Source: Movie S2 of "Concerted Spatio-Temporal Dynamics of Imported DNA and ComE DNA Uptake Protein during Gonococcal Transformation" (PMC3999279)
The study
The authors use fluorescently labelled DNA to follow, in single living gonococci, how external DNA is taken up during natural transformation, and what the periplasmic DNA-binding protein ComE does in this. Most cells in their samples are diplococci (two joined cocci with a septum between them).

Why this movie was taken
It is one of two example time lapses with long (10 kbp) DNA fragments. The strain is ΔpilV, which lacks a minor pilin and was chosen because it takes up more DNA and gives a stronger signal; recA is not induced. Left: brightfield, showing the cells. Right: epifluorescence of the same field, showing Cy3, attached covalently at random along the DNA. The cells themselves carry no fluorescent marker. Cells sit on a polystyrene-coated coverslip at 37 °C. Frames are 1 min apart, 30 frames; no clock or scale bar is given. The caption's figure number seems out of date; the text links this movie to Fig. 8.

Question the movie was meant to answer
Where and when does Cy3-DNA signal appear on the cells, and does its position or brightness change over time?

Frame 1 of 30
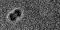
The system is a single gonococcal diplococcus, two cocci still joined at their septum, in an organism that is competent for transformation throughout growth. In work on Neisseria, the type IV pilus machinery captures DNA carrying a short uptake sequence, recognised by the minor pilin ComP, and brings it through the PilQ secretin in the outer membrane. In the periplasm, ComE binds the double-stranded DNA and is thought to act as a ratchet, stopping it from sliding back and so pulling it in. One strand then crosses the inner membrane through ComA, and RecA recombines it into the chromosome. The ΔpilV strain takes up more DNA, probably because PilV normally interferes with ComP. With recA uninduced, recombination should not use up the imported DNA.

Cy3 marks only the DNA, so a growing spot on the cell would report 10 kbp fragments accumulating, though fluorescence alone cannot separate surface binding from periplasmic import.

At the start, the pair is intact, with two dark lobes and a constriction between them. No Cy3 focus rises above the noise at the matching position, so the cell holds no detectable DNA yet; a few dyes on a single fragment could still go unseen.

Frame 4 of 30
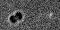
The diplococcus now carries its first detectable labelled DNA. A compact Cy3 focus has appeared within the last minute, with nothing distinct there in the preceding frames. Assuming the two panels are aligned, it lies on one coccus, toward its outer edge and away from the septum, while the sister coccus shows no signal.

So DNA has probably collected at one site, rather than coating the whole envelope. A 10 kbp fragment is about 3.4 µm long when stretched, several times the width of a coccus, so the focus means coiled or condensed DNA. In the periplasm, ComE binding could hold it this way, but a free coil of this length is also nearly as small as the optical blur. The focus could therefore still be DNA held outside at a pilus or secretin, or a fragment caught in passing. Only persistence and growth of the focus at this site would favour sustained uptake.

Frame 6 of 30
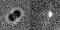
The coccus that acquired the first DNA is gathering more of it quickly: its Cy3 focus brightens at each of the next two minutes and also grows larger. Cy3 is fixed along each fragment, so compacting one 10 kbp molecule could sharpen a spot but would not add signal over a larger area. More fragments have therefore probably arrived. This persistence and growth weaken the idea of a fragment caught in passing and favour sustained uptake, with ComE perhaps retaining the DNA in the periplasm. Binding at the outer surface is still not excluded.

The DNA stays on the outer side of the same coccus, and the sister remains without a clear focus, so capture is uneven across the pair. The focus is now elongated roughly along the cell edge, as expected if DNA spreads within the periplasm or enters at two nearby sites. The diplococcus itself shifts slightly, perhaps pulled by pili or jostled thermally, so the small change in focus position is not evidence that DNA moved along the envelope.

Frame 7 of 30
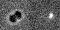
The coccus keeps its DNA as the whole pair moves. Over this minute both lobes shift together by a fraction of a cell width, and the Cy3 focus shifts in much the same direction, staying at the outer edge of the same coccus. The DNA is therefore probably attached to the cell rather than stuck to the coverslip beside it. This fits DNA held in the periplasm, perhaps by ComE, but DNA gripped at the outer surface would travel with the cell too. The focus moves slightly farther than the lobes, but too little to claim that DNA slid along the envelope.

The rapid gain of the previous minutes does not clearly continue: the focus is about as large as before, and its centre is too close to saturation to reveal a modest increase. The sister coccus still has no distinct focus. The septal notch looks deeper on one side, probably because the pair tilted, since constriction would hardly advance that far in a minute.

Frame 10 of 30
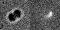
The coccus no longer holds all its detectable DNA in one compact spot. From frame 8 onward a faint extension of Cy3 signal runs from the bright focus across the same coccus toward the septum, and it persists in each of the next frames. The outer-edge focus remains dominant but looks narrower and slightly less intense by frame 10.

Some DNA may be spreading through the periplasm, where ComE could bind it along its length, or newly arriving fragments may be entering at a second site nearer the septum. Bleaching or defocus could explain the modest dimming but would not by itself create a directed tail. A rotation of the pair, or DNA trailing along the outer surface, could do so.

The far sister coccus still shows no distinct focus. The septal notch varies from minute to minute without progressive deepening, which supports tilt rather than advancing division.

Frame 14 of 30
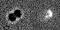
The loaded coccus now holds DNA along much of its outer envelope instead of mainly at one spot. Most of this change comes in a single minute, between frames 10 and 11, when the Cy3 focus broadens into a bright crescent that follows the coccus's outer curve and then persists. Near the septal notch, the faint extension gives way to a separate small focus, distinct by frames 13 and 14.

The coccus's total Cy3 rises by about a third in that one minute after four nearly flat ones, so labelled DNA has probably increased as well as spread. Rotation alone should add little, because light is collected from both faces of so small a cell; one or a few new fragments entering would. A crescent fits double-stranded DNA confined to the thin periplasm, where ComE could bind along it, and the septal focus could be a second entry site or DNA that moved within the periplasm. A surface coat could look similar. The dimming at frame 10 was temporary, so it was not bleaching or DNA loss.

The sister coccus has no distinct focus, but by frames 13 and 14 a weak, diffuse Cy3 signal lies over it, stronger than at the same distance on the other sides of the loaded coccus. A little DNA has therefore probably reached the sister too, by its own uptake or past the septum, which makes the load very uneven rather than all-or-none.

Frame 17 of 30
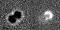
The loaded coccus now carries DNA around most of its visible envelope, with the side facing its sister the main gap. The advance comes mostly in one minute, between frames 15 and 16, when Cy3 signal extends along the previously weak flank to the opposite septal notch. By frame 17 the signal is a thick horseshoe around a dimmer centre, and the small septal focus noted earlier has become one end of this arc.

Total Cy3 on the coccus again jumps by about a third in that minute, without loss from the original side, so more DNA has probably entered, in a step like the earlier one. Rolling about the long axis is a poorer explanation, because the septal focus and the outer crescent keep their places while the new flank appears. The rim pattern argues against labelled DNA filling the cytoplasm and fits double-stranded DNA in the periplasm, where ComE could bind it all around the coccus. A surface coat would give a similar rim.

The sister still shows no distinct focus, but its diffuse signal has strengthened to more than twice that at the same distance on the other sides of the loaded coccus. It is probably gaining a little DNA of its own or across the septum. The horseshoe's gap therefore fits only a partial barrier at the septum, if any.

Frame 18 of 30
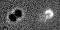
The loaded coccus keeps its DNA horseshoe, but a faint tail of Cy3 signal now seems to reach beyond it. The tail starts at the small septal focus, which forms the older end of the arc, and runs most of a coccus width along the sister's flank. A stretched 10 kbp fragment is about 3.4 µm long, so a single partly extended molecule could span this.

It may be DNA still outside, held at one end by a pilus or secretin and trailing while the rest is pulled in; the pair has just shifted roughly the opposite way. Alternatively, DNA may be entering or spreading along the sister's periplasm, which would weaken the idea of a septal barrier. One frame cannot decide, and the tail stands only slightly above the signal already spread over the sister. That diffuse signal is clearly stronger than at the same distance on the loaded coccus's other sides, so the sister probably carries a little DNA.

The arc moves with the pair, so its DNA remains attached. A fine pale line now separates the lobes, more likely a change of tilt or focus than division completing within a minute.

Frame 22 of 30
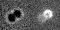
The loaded coccus now carries labelled DNA around almost its whole outline, including the side facing its sister. The gap in the Cy3 horseshoe narrows over frames 19 and 20, and from frame 21 a thick, nearly closed ring surrounds a dimmer centre. Only one sector, on the flank between the septal focus and the outer arc, stays clearly weaker. This fits double-stranded DNA filling the periplasm, with ComE perhaps binding it throughout, though a surface coat could also close the ring. Total signal rises by only about a sixth over these four minutes, so more of the change is redistribution than in the earlier abrupt steps.

The tail along the sister's flank does not stand out as a separate strand, but signal persists beside the septal notch. Any outside strand may have been reeled in, or the tail may have been the edge of DNA spread over the sister.

The sister's signal keeps growing and fills its footprint, reaching more than twice the level at the same distance on any other side of the loaded coccus. Stray light from the bright neighbour should be much the same all round, so most of this is probably real DNA, gained by the sister's own uptake or past the septum. The septal barrier, if any, is probably leaky.

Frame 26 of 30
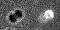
The loaded coccus keeps its DNA through these four minutes, and its net gain has slowed: total Cy3 rises by only about a tenth, mostly by frame 24. The ring stays about the same size around a dimmer centre and moves with the pair. Its outer half remains thick, the side facing the sister fills in further, and the same sector beside the septum stays weakest. Because that DNA-poor sector keeps its place, the pair has probably not rolled much. Near-saturated signal could hide a further gain. Other work estimates that one gonococcus can hold up to about 40 kbp of DNA in its periplasm (PMC10319059), only some four of these fragments, so this coccus may be nearing capacity, though local DNA could simply be running out.

The sister's signal also creeps up, by roughly a quarter, and extends across the coccus to its far edge. At the same distance on the other sides of the loaded coccus it is only about a third as strong or less, which favours real DNA in or on the sister over stray light.

Other cocci drift past in frames 24 and 25 without visibly altering the ring. The first shows no detectable Cy3, the second a faint patch, so gonococci nearby already differ in how much DNA they carry.

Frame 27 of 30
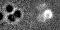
Other gonococci reach the pair within this minute: one coccus now lies close beside it, with another just beyond the sister. Type IV pili, the same machinery that captures DNA, also drive twitching and cell-to-cell attraction in gonococci, so pili may have pulled them together, though drift is equally possible from one frame.

A faint Cy3 patch appears near the closer visitor, offset by roughly half a coccus width. If the cell moved between the two exposures, it probably carries a little labelled DNA of its own, far less than the loaded coccus; loose DNA brought along is another possibility. Nothing shows DNA passing between cells.

The loaded coccus keeps its DNA as a ring around a dimmer centre, still weakest in the same sector beside the septum. That lasting weak sector is therefore probably a real DNA-poor part of the envelope, not a passing effect of tilt. The sister's weak signal persists at the same level across its whole width, again favouring real DNA there over stray light alone.

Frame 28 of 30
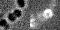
A second diplococcus has also taken up or bound DNA, so the loaded coccus is not exceptional. This pair now lies beyond the sister, partly outside the view, and strong, uneven Cy3 signal matches one of its cocci while its partner shows only haze. That repeats the one-sided loading of the followed pair and fits each coccus acquiring DNA largely independently, with limited sharing across the septum. Its DNA was probably acquired before arrival, since the pair has only just entered.

The close visitor of frame 27 has left its place, and another coccus, perhaps the same one, lies beside the loaded coccus with a faint Cy3 patch nearby. Such quick rearrangement weakens the idea of firm pilus-mediated attachment, though twitching or flow could both explain it.

The loaded coccus keeps an almost complete ring around a dimmer centre, so the encounters cost it no obvious DNA. The sister's weak signal also holds its level, as expected if it carries a little DNA of its own.

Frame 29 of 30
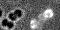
The second diplococcus, now fully in view beside the sister, repeats the loading pattern of the followed pair. Its outer coccus carries strong Cy3 signal in an uneven arc around a dimmer centre, brightest on the side away from its septum, while its partner shows only haze. DNA concentrated at the envelope of one coccus thus appears in two pairs. This fits double-stranded DNA in each coccus's own periplasm, where ComE could bind it, though a surface coat would look alike. The signal sits slightly off its coccus, probably because the pair moved between exposures.

The followed coccus keeps its DNA ring. Its sister holds its weaker Cy3 signal, spread over the whole coccus out to the far edge rather than fading steadily away from the ring. Stray light alone would not do this, so a little DNA is probably really there.

The other visitor has left, and the faint patch near it is gone too, as expected if that coccus carried the DNA.

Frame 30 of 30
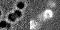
The followed coccus ends the movie still holding its DNA. Its Cy3 signal remains a thick ring around a dim centre, weakest in the same sector beside the septum as in the preceding minutes. The ring formed about 17 minutes after the first focus, by way of a crescent and a horseshoe. Total signal levelled off about three minutes later and has stayed within roughly 5% since, for some six minutes. That fits stable retention of double-stranded DNA in the periplasm, probably by ComE, though this movie cannot exclude a surface coat. Slow transport of one strand into the cytoplasm could also go unnoticed here.

Another coccus has arrived beside the loaded one, and a faint, diffuse Cy3 patch matches its position well. It therefore probably carries a little DNA of its own, so loading varies widely among cells. The second diplococcus moves partly out of view, with strong signal still on its outer coccus.

The sister's signal is as strong as in the last few minutes and again reaches its far edge. It has built up slowly and held, while the other sides of the loaded coccus stayed much dimmer, so the sister probably carries a small load. Whether it took this DNA up itself or received it across the septum stays open.

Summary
Gonococci capture DNA with type IV pilus machinery and pull it through the PilQ secretin. In other work, periplasmic ComE binds the double-stranded DNA and is thought to ratchet it in. Here one diplococcus began without detectable Cy3-DNA. At 3 min (frame 4) one coccus gained a focus at its outer edge, away from the septum, which grew over the next two minutes. By 10 min (frame 11) the DNA formed a crescent along the outer envelope, joined by a small focus near the septum; by 15–16 min it was a horseshoe, and by 20 min (frame 21) a nearly closed ring around a dimmer centre. Total signal rose unevenly, with gains of about a third in single minutes at frames 11 and 16, then levelled off from about 23 min and held to 29 min, as expected if ComE retains double-stranded DNA in the periplasm. The sister coccus gained a weak, diffuse signal from about 12 min (frame 13), which grew until about 25 min and then held; it probably carries a small load. Other gonococci passed from 23 min and came close from 26 min, including a second diplococcus with one strongly labelled coccus. Whether the DNA was periplasmic or coated the surface cannot be decided from this movie alone.

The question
This movie largely answers the question for the followed pair. Frame 4 shows the first focus at the outer edge of one coccus, and later frames show the signal moving with the cell. Position and brightness do change: the focus brightens in frames 5–6, then the signal spreads as a crescent (frame 11), a horseshoe (frames 16–18) and a ring (from frame 21), with little net change after frame 24. Near-saturated signal makes the gains lower limits and could hide later uptake, so the plateau is not certain. Rolling is unlikely to explain the jump at frame 16, because total signal rises and existing features keep their places. The sister's weaker signal is probably real DNA: it is several times stronger than at the same distance on the other sides of the loaded coccus. Its route is unresolved. Only one pair is followed throughout, so its timing may not be typical.

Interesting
1. Loading is very uneven in both strongly labelled pairs (frames 4–30 and 28–30), but not all-or-none. Each coccus may import DNA mostly independently, with the septum a partial barrier. I am confident of the asymmetry, but unsure of its cause. It is not a rule: in the companion movies of this strain, short fragments label both cocci early, and another 10 kbp pair ends with strong signal on both. Photobleaching a periplasmic fluorescent protein in one coccus would test exchange, and many pairs scored by septal stage would show whether asymmetry depends on division.

2. A faint tail extends from the septal focus along the sister in frame 18. It could be a 10 kbp molecule partly outside during import, or the edge of DNA spread over the sister. My confidence is low, because it barely exceeds the sister's own signal. Second-scale imaging, with DNase I added to remove exposed DNA, would test this.

3. DNA fills the envelope in order: outer edge, septal focus, opposite flank, then the septum-facing side, with a sector beside the septum staying weakest. The two abrupt gains are of similar size, which could mean fragments entering one or a few at a time; an estimated periplasmic capacity of about 40 kbp (PMC10319059) would be only four fragments. My confidence is good for the order and the gains, low for counting fragments. Unsaturated imaging calibrated to single fragments would test this; labelled PilQ, pulses of two differently labelled DNAs, photobleaching part of the ring, and ΔcomE cells could separate entry from spreading.

